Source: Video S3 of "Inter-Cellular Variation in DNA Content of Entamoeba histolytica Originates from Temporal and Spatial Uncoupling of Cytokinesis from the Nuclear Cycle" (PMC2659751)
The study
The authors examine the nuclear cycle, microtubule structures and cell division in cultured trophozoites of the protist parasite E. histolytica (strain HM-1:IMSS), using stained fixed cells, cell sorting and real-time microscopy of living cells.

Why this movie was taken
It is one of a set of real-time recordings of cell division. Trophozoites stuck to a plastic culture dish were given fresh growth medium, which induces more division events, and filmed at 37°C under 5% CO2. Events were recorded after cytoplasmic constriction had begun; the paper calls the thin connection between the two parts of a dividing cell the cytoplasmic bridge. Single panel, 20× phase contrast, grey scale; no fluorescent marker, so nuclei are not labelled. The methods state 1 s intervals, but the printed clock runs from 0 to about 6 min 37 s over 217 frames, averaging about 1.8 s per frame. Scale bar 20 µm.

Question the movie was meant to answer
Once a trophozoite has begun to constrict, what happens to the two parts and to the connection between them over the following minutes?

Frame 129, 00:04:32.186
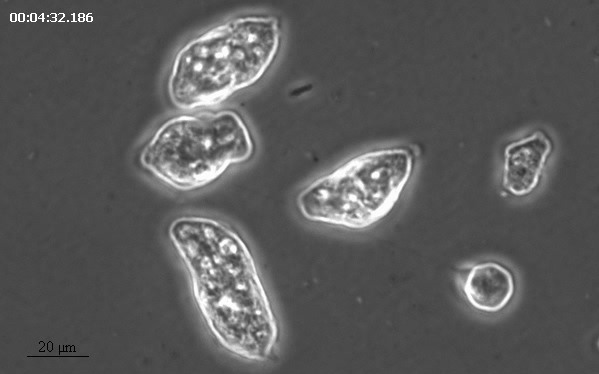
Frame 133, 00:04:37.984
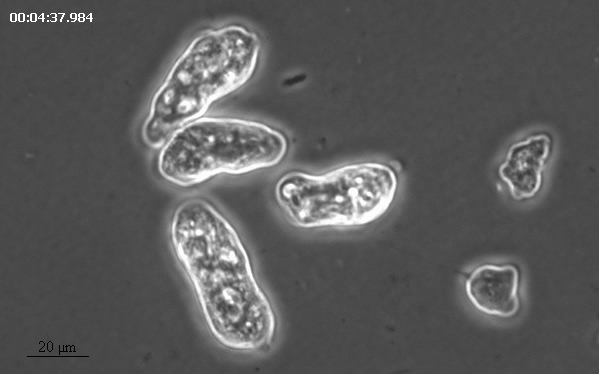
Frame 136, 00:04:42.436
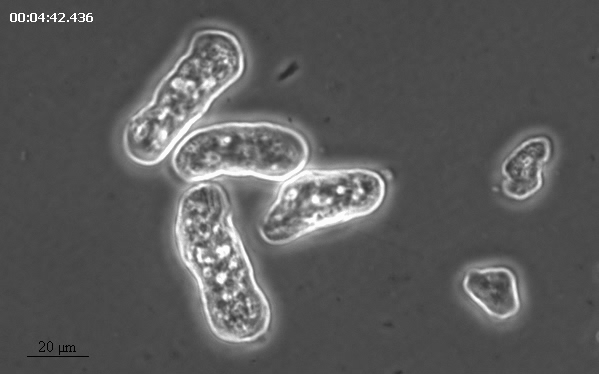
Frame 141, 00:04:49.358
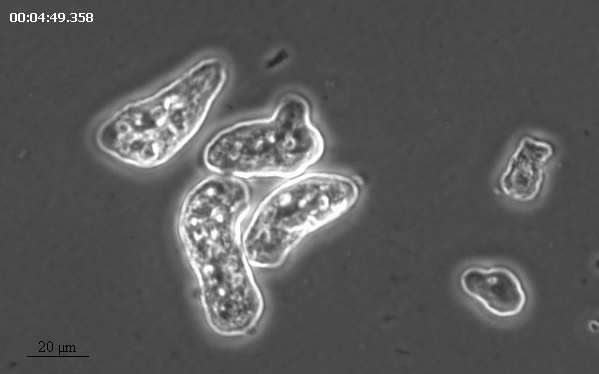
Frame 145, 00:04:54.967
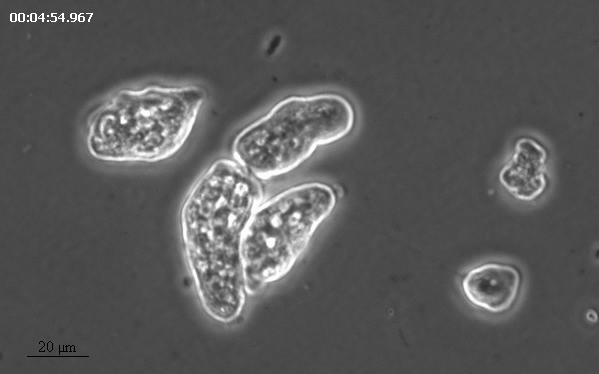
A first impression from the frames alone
The larger daughter touches three other amoebae without merging, then merges with its sister within seconds. Seen: around frames 129-155 the larger daughter presses against or abuts the upper, middle and lower amoebae in turn and keeps its boundary. The middle and lower amoebae also lie flank to flank from about frame 141 into the 150s without merging. Yet the boundary with the sister is lost within a few seconds of contact. This is a control within the same cell and is stronger than the late pair at frames 203-217. Inference: merging competence is specific to the sister pair (residual bridge, membrane scar, matched surface) or to the cell-cycle stage of both partners. Phase halos can make near-touching look like contact.

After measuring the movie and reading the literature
A dividing amoeba rejoins only its other half
In one film, a dividing Entamoeba touched three full-sized neighbours for seconds at a time and stayed separate, then merged with its own other half within about 3 seconds of touching it, and the merged cell next embraced a small unrelated-looking amoeba for about 50 seconds without merging; whether the two halves had ever fully separated is not settled.

Untested first: nothing here labels membrane or cytoplasm, no unrelated dividing cell is touched, and the bridge cannot be followed to the moment of contact. What follows is one event.

A trophozoite splits into a large and a small half joined by a hair-thin thread. The large half meets neighbours, returns and becomes one cell with the small half. Are the neighbours a control? Yes, though a thinner one than the first reader thought.

Measured as a shared border, and checked against a visible gap, the large half touches the upper, middle and lower amoebae for 7, 4 and 11 s; two bystanders lie together for 28 s; the late pair scores in one frame only. My eye estimates were up to three times longer. None of these pairs merges. The rim between interiors stays at 129-183 grey levels; between the halves it falls from 138 at contact to 107 two frames later and stays at 87-113. The frames show a gap at 171, touching halos at 172, a partial wall at 173 and an open boundary at 174-175, about 3 s. Areas add up and no inner ring is left, so the small half was not swallowed.

The best control was not in the note: the merged cell then enfolds another small amoeba for about 50 s and lets it go with its outline whole. Against this, the rim dips to 104 in two frames of that embrace, as low as in merged cells, and recovers at the end. In all, 1 of 1 sister pair and 0 of 6 non-sister pairs merged. In the two other movies sisters never meet again and neighbours do not merge.

The cause is inferred. The source paper says that in 8 of 40 divisions the bridge contracted unsevered and the halves fused, citing this movie. The thread points at the large half until about frame 137; at 145-151 a weak line keeps its old direction while the large half has moved on; later nothing is detected, and median images are blank after about 148. A middle amoeba lies across the line and may have cut or bent it. Contact is near the old stub. An uncut, slack bridge remains the likeliest single account (about 50%); re-fusion after a real cut is about 25%.

Fusion of halves is in the source paper, and absence of fusion between E. histolytica strangers is reported. Selective fusion is known in E. invadens. Only the side-by-side comparison is added.

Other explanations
1. Bridge never cut (source paper: it 'contracted'); then no recognition and no fusion of separate cells. For: line at z 4.3-6.5 toward D through frame 137; contact near the stub. Against: at 145-151 a line near the old 205° direction is at z 4.9-6.9, while toward D (216-222°) z is 3.0-4.0, controls 2.4-3.9; nothing by 153-161. Median images show no clear thread after about 148, so the late fixed line is itself weak. A slack, bent or sub-resolution bridge is not excluded. About 50%.

2. Bridge broken, perhaps by M lying across its line from about frame 120, then true re-fusion. For: lost alignment. Against: no snap or recoil seen. About 25%.

3. Cell-cycle stage of both partners, not sisterhood. Not separable: 0 stage-matched unrelated pairs. About 10%.

4. Engulfment or overlap. Against: one open contour, no inner ring, area adds up, no re-separation for about 60 s. About 5%.

5. Chance or geometry. With one shared merging rate, the event falling in 1.4-3 s of sister contact rather than 102 s of others has about 1-3% odds, but the movie was chosen because it merged and contacts are autocorrelated; front-to-pole also differs from flank contact. About 10%.

6. Non-sister membranes never touched (halos). Serious for U, M and the late pair (4-7 s or less); unlikely for t and M-L.

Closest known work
Nearest: PMC2659751 (opened), the same movie: halves fused in 8 of 40 divisions. What is left as new: only the within-movie comparison with non-sister contacts (0 of 6 pairs), and the doubt whether a bridge still joined the halves.

PMC6079502 (opened): E. invadens encystation giant cells fuse on contact but 'never fused with normal trophozoites'; no cell fusion seen for multinucleate E. histolytica. Same: selective, fast fusion. Differs: other species and stage, not sister halves.

PMC4726151 (opened): E. histolytica overexpressing EhPC4 or EhNUDC stretch a bridge and contract again; no cell-cell fusion seen. Same: aborted division reunites halves, strangers do not fuse. Differs: engineered cells; no contact-by-contact comparison in the passages read.

PMC7374626 (opened): Acanthamoeba, fusion never observed by live imaging.

PMC6562445 (abstract only): Dictyostelium midwife division. Biron 2001: seen only as a citation.

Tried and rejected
Engulfment; mistaken identity across the time gap; t as the sister (the thread joins the other small cell); a splice at the merging frames (none). Thread detector of a check too noisy after about frame 113, replaced by a check with background controls. Area thresholds 125 and 135 broke open outlines; 115 kept, using frames with closed outlines. Interior-distance contact test failed on granular cells and was replaced by the watershed border test, whose single-frame entries can miss or drop contacts.

